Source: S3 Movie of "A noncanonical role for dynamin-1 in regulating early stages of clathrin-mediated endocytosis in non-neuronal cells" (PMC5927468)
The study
The authors put fluorescent tags on two isoforms of the GTPase dynamin, dynamin-1 (Dyn1) and dynamin-2 (Dyn2), and use live imaging to compare what each does at clathrin-coated pits in non-neuronal human lung cancer cell lines.

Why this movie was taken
To follow both isoforms and clathrin together in the same cell. These are A549 cells, genome-edited so that Dyn2 carries mRuby2 (all alleles) and the Dyn1 splice form "a" carries eGFP (2 of 3 alleles), both at endogenous levels. Clathrin light chain a (CLCa) with a SNAP tag, labelled with a far-red 647 dye, was added by lentivirus and marks clathrin-coated structures. No drug or growth factor is mentioned for this movie. Imaging is TIRF, which shows only fluorescence near the coverslip-facing membrane. Three greyscale panels of the same field: left Dyn1a-GFP, middle Dyn2-mRuby2, right SNAP647-CLCa. One frame every 2 s; printed clock 0 to 300 s. No scale bar is visible. Brightness cannot be compared between panels as a measure of protein amount, because the fluorophores and imaging conditions differ.

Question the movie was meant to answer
Where and when do Dyn1 and Dyn2 appear relative to clathrin structures and to each other?

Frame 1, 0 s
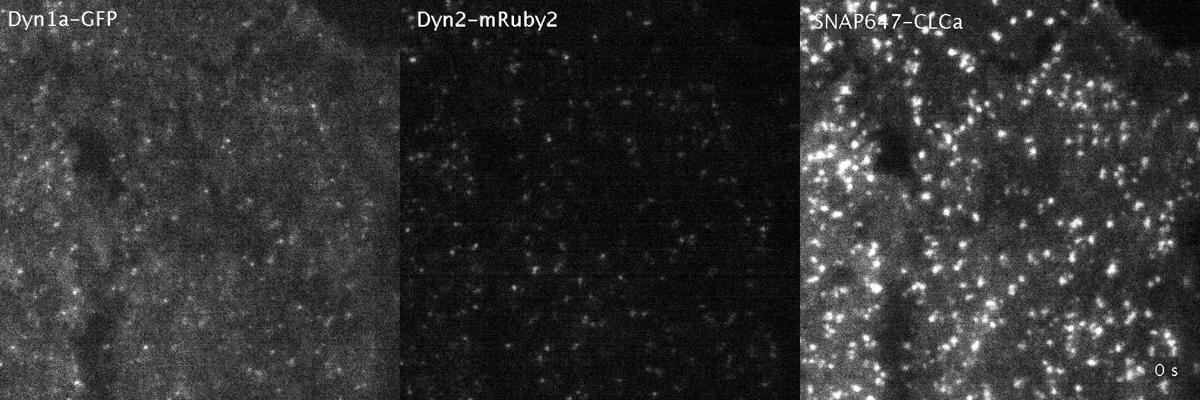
The plasma membrane on the underside of these A549 cells is taking in cargo through clathrin-coated pits. In work on other cells, adaptors and clathrin build a coat over tens of seconds, the membrane bends into a bud, and dynamin assembles around the neck, where GTP hydrolysis drives scission. Dyn2 is the ubiquitous isoform. Dyn1 is best known from neurons, and in non-neuronal cells is thought to be held largely inactive by phosphorylation. Tagging both at endogenous levels asks whether they join the same pits, and in what order.

Already at this moment both isoforms sit mainly on clathrin, and largely at the same sites. About three quarters of the spots of either dynamin lie on a CLCa structure, and about three quarters of the Dyn1a spots coincide with a Dyn2 spot, where chance overlap would give only a few per cent. Just over half of the CLCa structures carry a detectable dynamin, so the coats are probably a mix of young pits, mature pits and longer-lived patches. Dyn1a forms the fewest spots, over a haze that drops beyond the cell edge and is probably partly unassembled protein; one allele is untagged, so some Dyn1 is invisible. The dark gaps in Dyn1a and clathrin probably mark membrane lifted from the coverslip or a cell border. A single frame cannot give order or lifetime.

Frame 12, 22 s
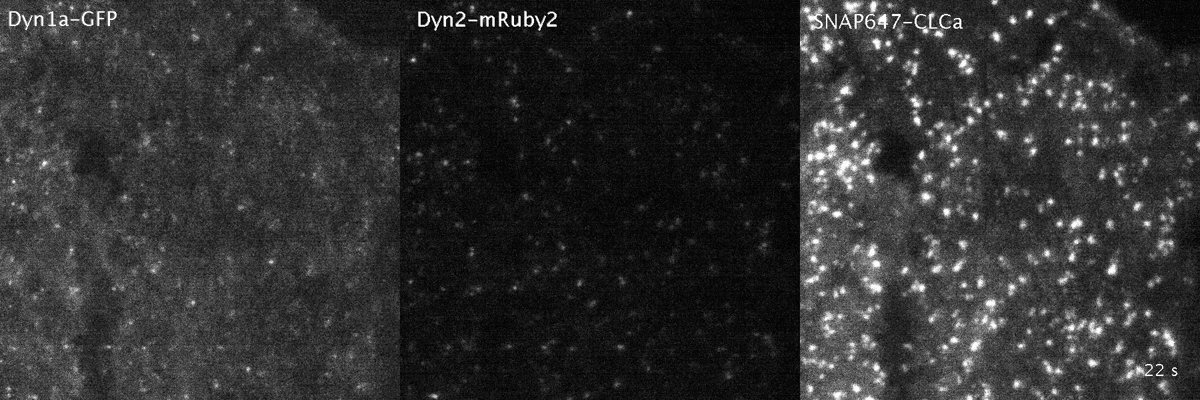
Dynamin is being exchanged at the membrane much faster than the clathrin coats are. About nine in ten CLCa structures seen at 0 s are still in place at 22 s, as expected if coats take tens of seconds or longer to mature, whereas only about two in five Dyn1a or Dyn2 positions are occupied at both times. The dynamins are loading onto coats that are already there.

The two isoforms can come and go together. On one coat in the patch below and left of the upper dark gap, Dyn1a and Dyn2 brighten together at 12 to 14 s and are both down by 16 to 18 s, while CLCa does not change. The coat outlives this burst, so it is probably a small assembly that formed and fell apart, or a scission that left clathrin behind; nothing here reports cargo leaving. Elsewhere Dyn1a rises more slowly: just below and right of the upper gap it strengthens by 22 s on a bright, steady coat that also holds Dyn2.

The dark gaps stay put, so the lower membrane is not grossly rearranging.

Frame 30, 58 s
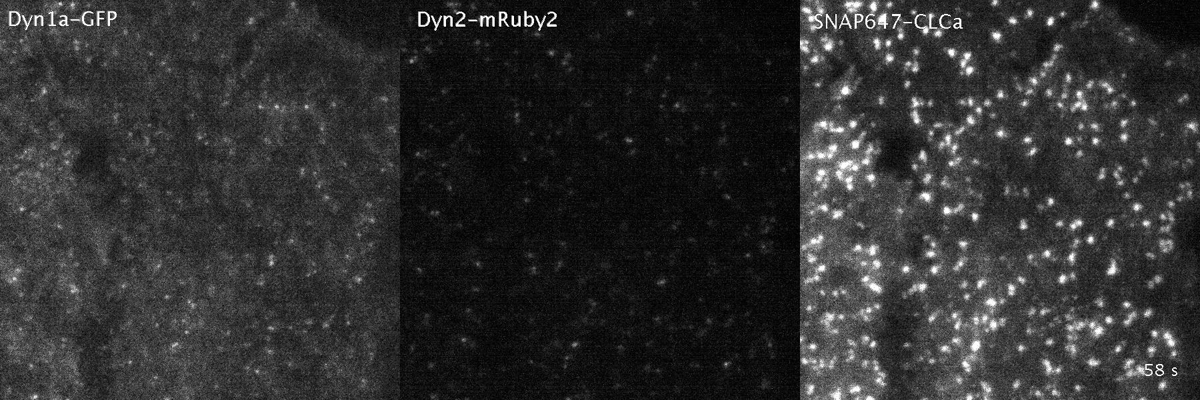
Both dynamins assemble together at single coats, with lifetimes from a few seconds to about half a minute. Right of the lower dark strip, Dyn1a and Dyn2 build up from about 22 s, stay high on one coat to about 48 s and both collapse by 50 s, while its CLCa weakens but does not vanish. Near the small dark patch between the gaps, a Dyn1a and Dyn2 flash peaks at 34 s and is gone by 36 to 40 s.

One coat completes the sequence expected of a pit. Near the left edge, Dyn1a rises from 20 s to a peak near 26 s, Dyn2 peaks at 28 to 30 s, and both dynamins and CLCa are lost by 34 s. This probably is a vesicle pinching off and leaving, since all three go together, though no cargo signal confirms scission.

The isoforms are not always matched in strength: farther right of the upper gap, Dyn1a stands out from about 34 to 56 s with very little Dyn2 on a coat that persists. Below the upper cell edge a short row of clathrin-lined sites carries Dyn1a from about 46 s, with Dyn2 on several of them. Both dynamin panels are slowly dimming, Dyn2 faster, probably from bleaching.

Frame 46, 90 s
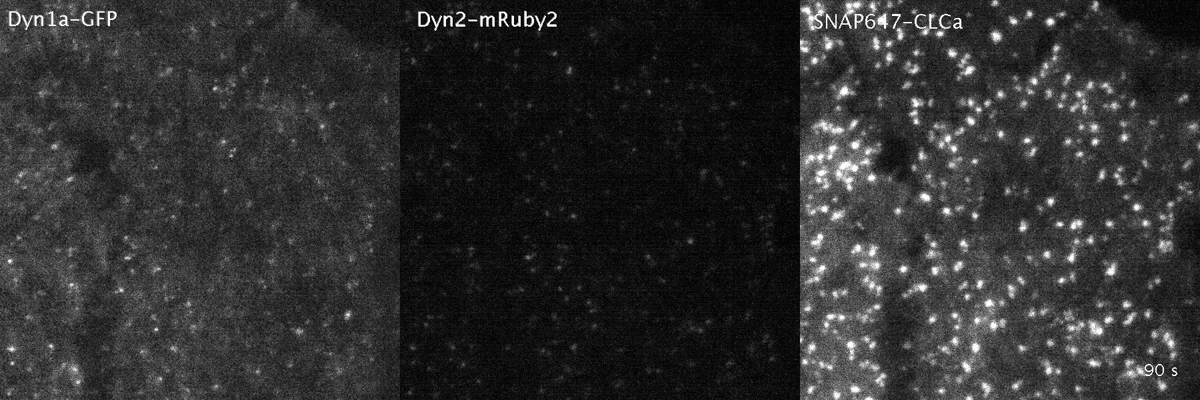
Two coats near the upper dark gap show both dynamins bursting just before clathrin is lost, the sequence expected of a pit that completes. Beside the gap's lower right margin, Dyn1a and Dyn2 climb from about 60 s to a peak at 76 s and are down by 80 to 82 s; CLCa holds to 80 s and has more than halved by 84 s. Farther to the right, both isoforms rise from about 74 s, peak together at 80 s and are lost at 82 s, and CLCa falls by half by 86 s. In both, the dynamins rise and fall within a frame or two of each other. Scission and vesicle departure are the likely causes, though cargo was not followed.

Other membrane holds dynamin for longer. Two groups of Dyn1a clusters, one just left of the lower dark strip and one near the left edge, keep signal from 58 to 90 s while their brightest points change. This favours repeated recruitment or exchange, at neighbouring pits or a long-lived coat. The short row below the upper cell edge also keeps several Dyn1a and Dyn2 clusters at 90 s, at partly different points, so recruitment is being renewed along it.

Most CLCa structures, about nine in ten, stay in place over the interval.

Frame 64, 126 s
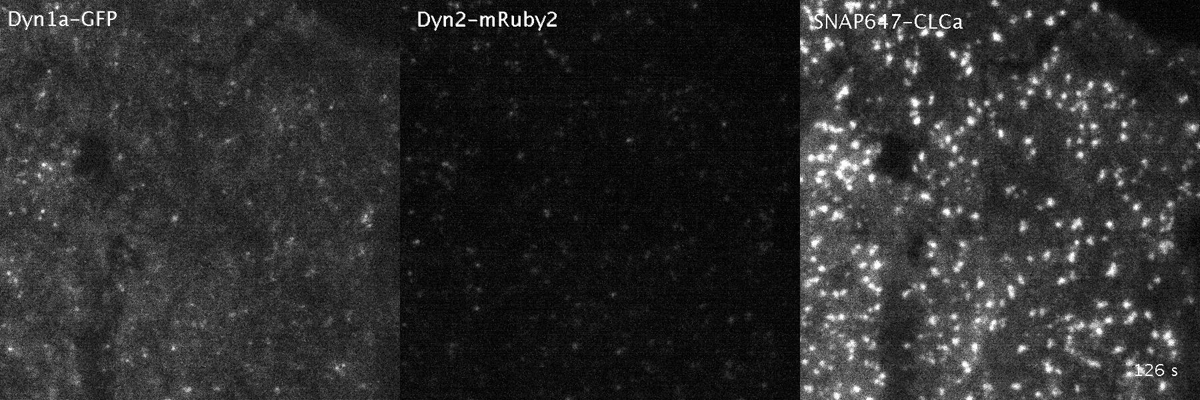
Dyn1a and Dyn2 assemble together in one bright, isolated burst that has no detectable clathrin. Below and right of the upper gap, Dyn1a starts rising by about 88 s, Dyn2 follows from about 96 s, both are high from about 100 to 110 s, and both are gone by 118 to 120 s, while CLCa at that point never rises above background. This may be dynamin at a coat carrying too little labelled CLCa to see, or dynamin acting without clathrin; the lag favours Dyn1a arriving first at this one site.

The clathrin-dense patch left of the upper gap regains several Dyn1a clusters by 114 s, brighter at 126 s, and Dyn2 recovers there as well. CLCa in the patch is unchanged, so dynamin is reloading onto standing coats or onto new pits among them. The change is modest and the patch was never empty, so this is an upswing in one busy area, with recruitment continuing across the rest of the membrane.

Beside the lower dark strip, one Dyn1a site weakens by 110 s and rebrightens by 120 s, supporting repeated recruitment. A small dim patch between the gaps deepens to about 120 s, mostly in CLCa, probably membrane lifting slightly from the coverslip.

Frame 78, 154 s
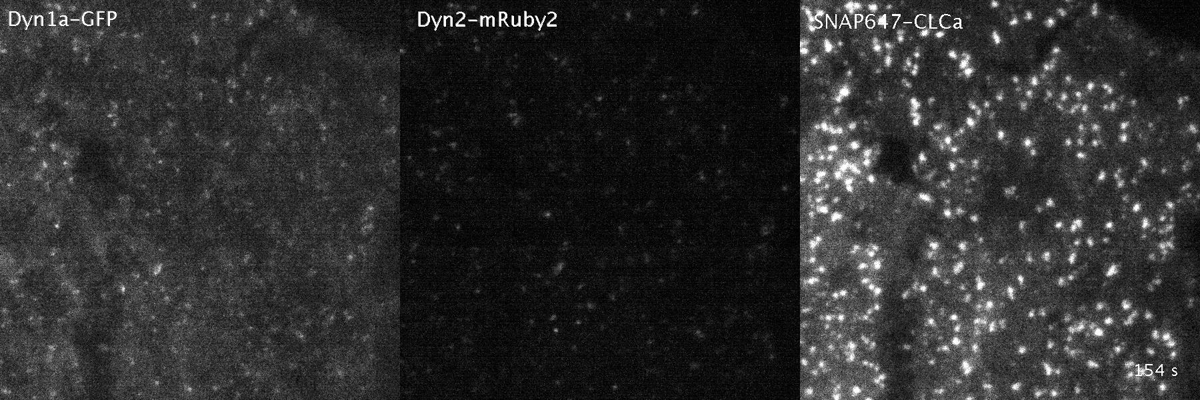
Both dynamins reload together onto a coat right of the lower dark strip. Dyn1a, absent at 126 s, and Dyn2, weak there, rise from about 132 s to a first shared peak at 140 s; Dyn1a is then strong and elongated at 150 to 154 s with Dyn2 at the same position. CLCa there is steady throughout, so this is recruitment onto a standing coat or adjoining pits, and neither isoform clearly leads.

A second site, just left of the space between the two gaps, flares at the end of the interval: Dyn1a is up by 148 to 150 s, Dyn2 joins from about 150 s, and both are still there at 154 s on a dim coat.

Dyn1a keeps its range of lifetimes. A neighbour of the elongated site, at the head of the strip, holds signal throughout, and a cluster between them comes up at about 142 s and lasts to the end, with Dyn2 weaker. In the patch left of the upper gap, the brightest clusters fade by about 136 s while others along the gap's margin brighten to 150 s, so recruitment moves among sites as CLCa stays broadly stable. The small dim patch fills in again by about 144 s, probably as membrane settles back.

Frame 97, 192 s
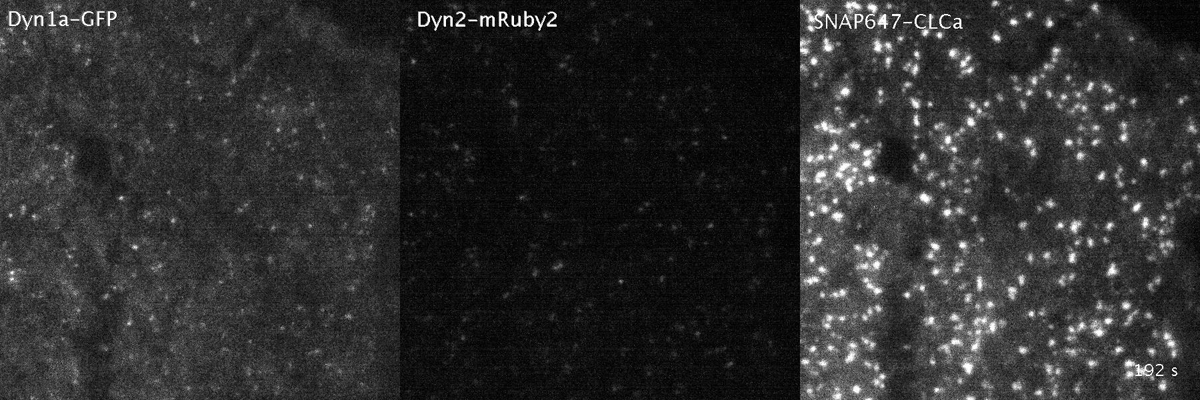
Dyn1a and Dyn2 are holding several coats together for tens of seconds, which strengthens the case for sustained or repeated recruitment over single brief assemblies. The elongated site right of the lower dark strip keeps both isoforms from 154 to 192 s, fluctuating and changing shape on a steady coat. Dynamin is probably exchanging there, or loading in turn onto adjoining pits. The bright Dyn1a cluster at the strip's head gives way to a row of smaller ones; at the leftmost of these CLCa is still building as Dyn1a and Dyn2 climb, so a growing coat is gaining both dynamins.

Other sites finish quickly. Above and right of the upper gap, both isoforms peak at 158 to 160 s and are gone by 166 s, and CLCa is lost by about 170 s. The site left of the space between the gaps loses both by 156 s, with CLCa about halved by 158 s. Both losses fit a vesicle leaving.

Matching is not exact: a Dyn1a cluster above the row is bright from about 172 s with little Dyn2. Just below and right of the upper gap, Dyn1a brightens by 192 s on a bright, steady coat with Dyn2 present. Most CLCa structures persist; no signal here reports scission itself.

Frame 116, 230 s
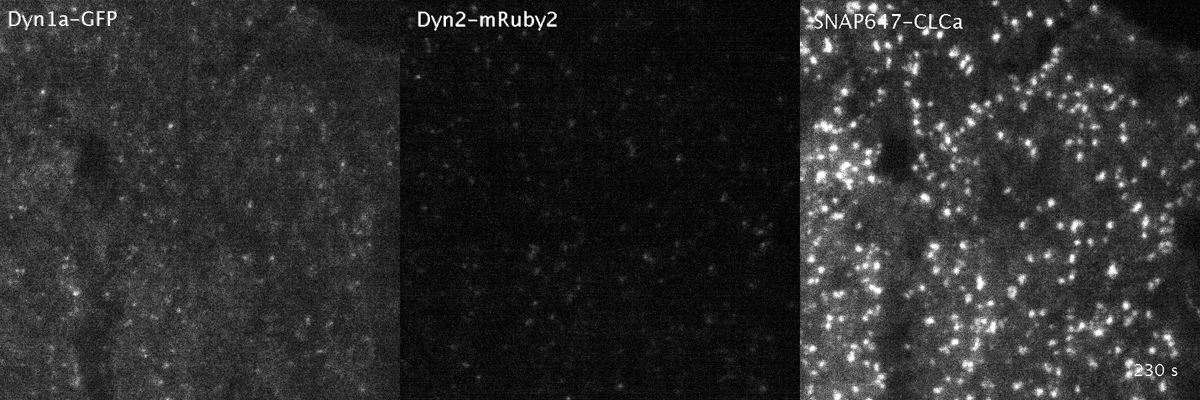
A coat at the head of the lower dark strip completes the full sequence seen in pits. Its CLCa has been high, Dyn1a and Dyn2 climb together from about 200 s to a shared peak at 216 s, and both then drop sharply while CLCa, already falling, is down by about half at 230 s. This probably is constriction and vesicle release, with dynamin and coat leaving together, though no cargo signal confirms it.

A different behaviour holds just below and right of the upper gap. There Dyn1a is bright to about 200 s, dips, returns at 212 s with Dyn2 alongside, and weakens again, while CLCa does not change. In fibroblasts, dynamin also flickers on coats, and some coats survive a scission event and host another (PMC3323523), so renewed recruitment on one persistent coat is likely.

Just left of the strip, Dyn1a strengthens by 204 s and is still bright at 230 s with little Dyn2, so Dyn1a can occupy a coat well before Dyn2 builds up. Right of the strip, the two isoforms leave the elongated site together, both dropping at 224 to 228 s, and CLCa there persists. Most coats across the field outlast these changes.

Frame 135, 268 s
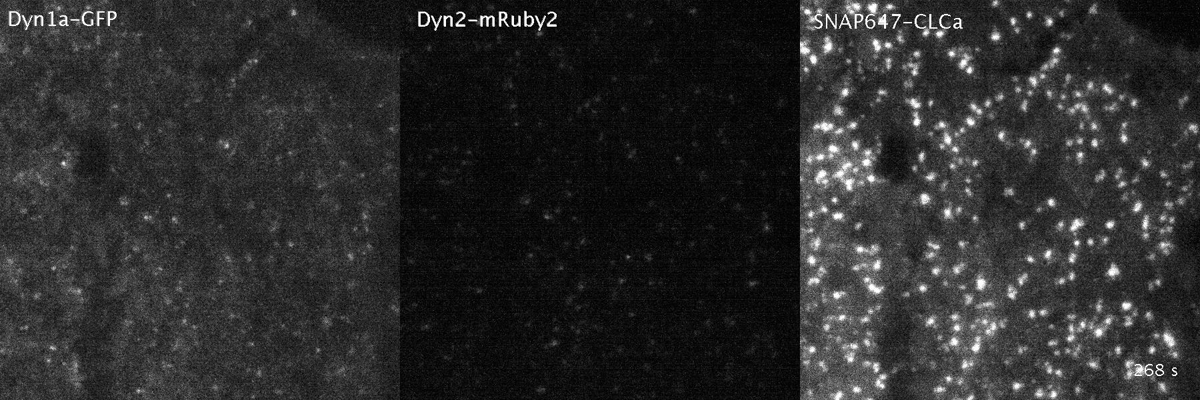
The two dynamins do not arrive in a fixed order: different coats show opposite sequences. Just left of the lower strip, where Dyn1a was already strong, Dyn2 surges from about 240 s, both are at their highest at 242 to 246 s, and both drop by 250 s. CLCa barely changes, so the coat survives; Dyn1a then spreads into a short row by 256 s and largely fades. Below and right of the upper gap the order is reversed on a companion coat: CLCa and Dyn2 come up first, by 234 to 238 s, and Dyn1a follows, climbing from about 252 s to its peak at 268 s with Dyn2 still there.

The recurring site nearer the gap keeps a bright, steady coat, on which Dyn1a builds gradually and Dyn2 appears at 256 to 258 s and again near 268 s. Farther right of the strip, both isoforms peak at about 262 s and CLCa then falls sharply, probably a pit leaving.

At the upper gap's right margin Dyn1a peaks near 242 to 244 s almost without Dyn2 and is weak by 268 s. Dyn1a also lines the file of coats running up to the upper cell edge, with weak Dyn2. Most CLCa structures stay in place.

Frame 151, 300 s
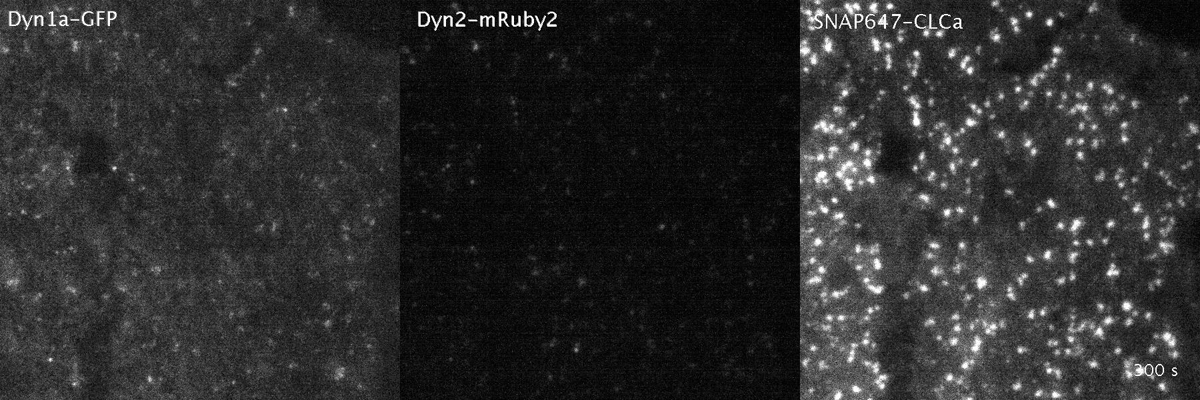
Both dynamins act on one persistent coat and then leave it. Just below and right of the upper gap, Dyn2 builds through 272 s with peaks at 278 and 288 to 290 s; Dyn1a fluctuates alongside to about 294 s, and both have faded by 300 s. CLCa there is only slightly lower at the end, so the coat has outlived this bout. Its companion behaves differently: Dyn1a and Dyn2 both fall from 268 to 274 s and CLCa declines after them, as expected if that pit left, so neighbouring coats release dynamin independently.

Elsewhere the isoforms assemble in shorter bouts, usually together. At the head of the lower strip Dyn1a peaks at 282 s and Dyn2 between 282 and 288 s, and both are down by 290 s on a steady coat. A pair farther left gains both isoforms from about 284 s, strongest near 288 to 294 s. At the upper gap's right margin Dyn1a lights up by 300 s with hardly any Dyn2.

Most coats persist to the end while both dynamins turn over on them. Some dynamin bouts end with the clathrin and are probably completed pits; others leave the coat behind. Scission itself has no reporter here.

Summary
Clathrin-coated structures draw in cargo and curve the membrane; in other work, dynamin then assembles at the bud neck and drives scission. Here about 70% of the spots of each dynamin isoform lie on CLCa, and about two thirds of Dyn1a spots coincide with Dyn2, far above the 3 to 6% expected by chance. Coats are the stable partner: about nine in ten CLCa structures persist across each interval of roughly half a minute, against about two in five Dyn1a or Dyn2 positions. At some coats both dynamins climb, peak and disappear as CLCa is lost (26 to 34 s near the left edge, 76 to 84 s beside the upper gap, 216 to 230 s at the head of the lower strip), probably completed pits. At others they come and go while the coat stays, most clearly below and right of the upper gap, where CLCa is bright for the whole movie. Dyn1a sits over a haze that is probably partly unassembled protein. Both dynamin signals dim, Dyn2 more, which is probably bleaching. Scission has no direct reporter.

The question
Where: both isoforms assemble mainly on clathrin structures, and mostly on the same ones. Their relative amounts vary between sites, so leakage of one signal into the other channel does not explain the match. When, relative to each other: across several hundred shared bouts the median difference in onset is 0 s, with about a quarter led by Dyn1a and a quarter by Dyn2 by 4 s or more; any consistent lead is shorter than the 2 s frame interval. When, relative to clathrin: in 20 coats that ended sharply, both rose over the last 20 to 30 s, peaked about 8 s before CLCa had halved and left with it. In fibroblasts, overexpressed Dyn1 likewise flickers, then bursts 2 to 4 s before a vesicle is detected (PMC3323523). Both also visit coats that do not end. The movie shows co-recruitment; it cannot show what each isoform does, which needs removal of each one.

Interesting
1. Dynamin returns to the same standing coat, below and right of the upper gap, in bouts at about 20 to 60, 192 to 212 and 256 to 290 s. About half of the coats present at mid-movie can be followed throughout. They may be plaques, which are proposed hubs for budding (PMC5511353), coats that survive several scissions, or an effect of added CLCa. The return is clear, its cause is not. A pH-sensitive cargo scission assay with correlative electron microscopy would separate these.

2. The order of the isoforms differs between coats. Left of the lower strip Dyn1a holds for about 40 s before Dyn2 surges at 240 s; on a coat below the upper gap Dyn2 leads Dyn1a by 10 s or more before 268 s. Local phosphorylation or different binding partners might set this, though noise and unresolved neighbouring pits could contribute. GSK3β inhibition with the same three labels would test it.

3. About one in ten strong Dyn1a clusters carries Dyn2 but no nearby detectable CLCa, such as the bright burst at 90 to 118 s. These may be coats with little labelled clathrin, or dynamin acting without clathrin; I am unsure. Labelling endogenous AP2 or clathrin heavy chain would decide.

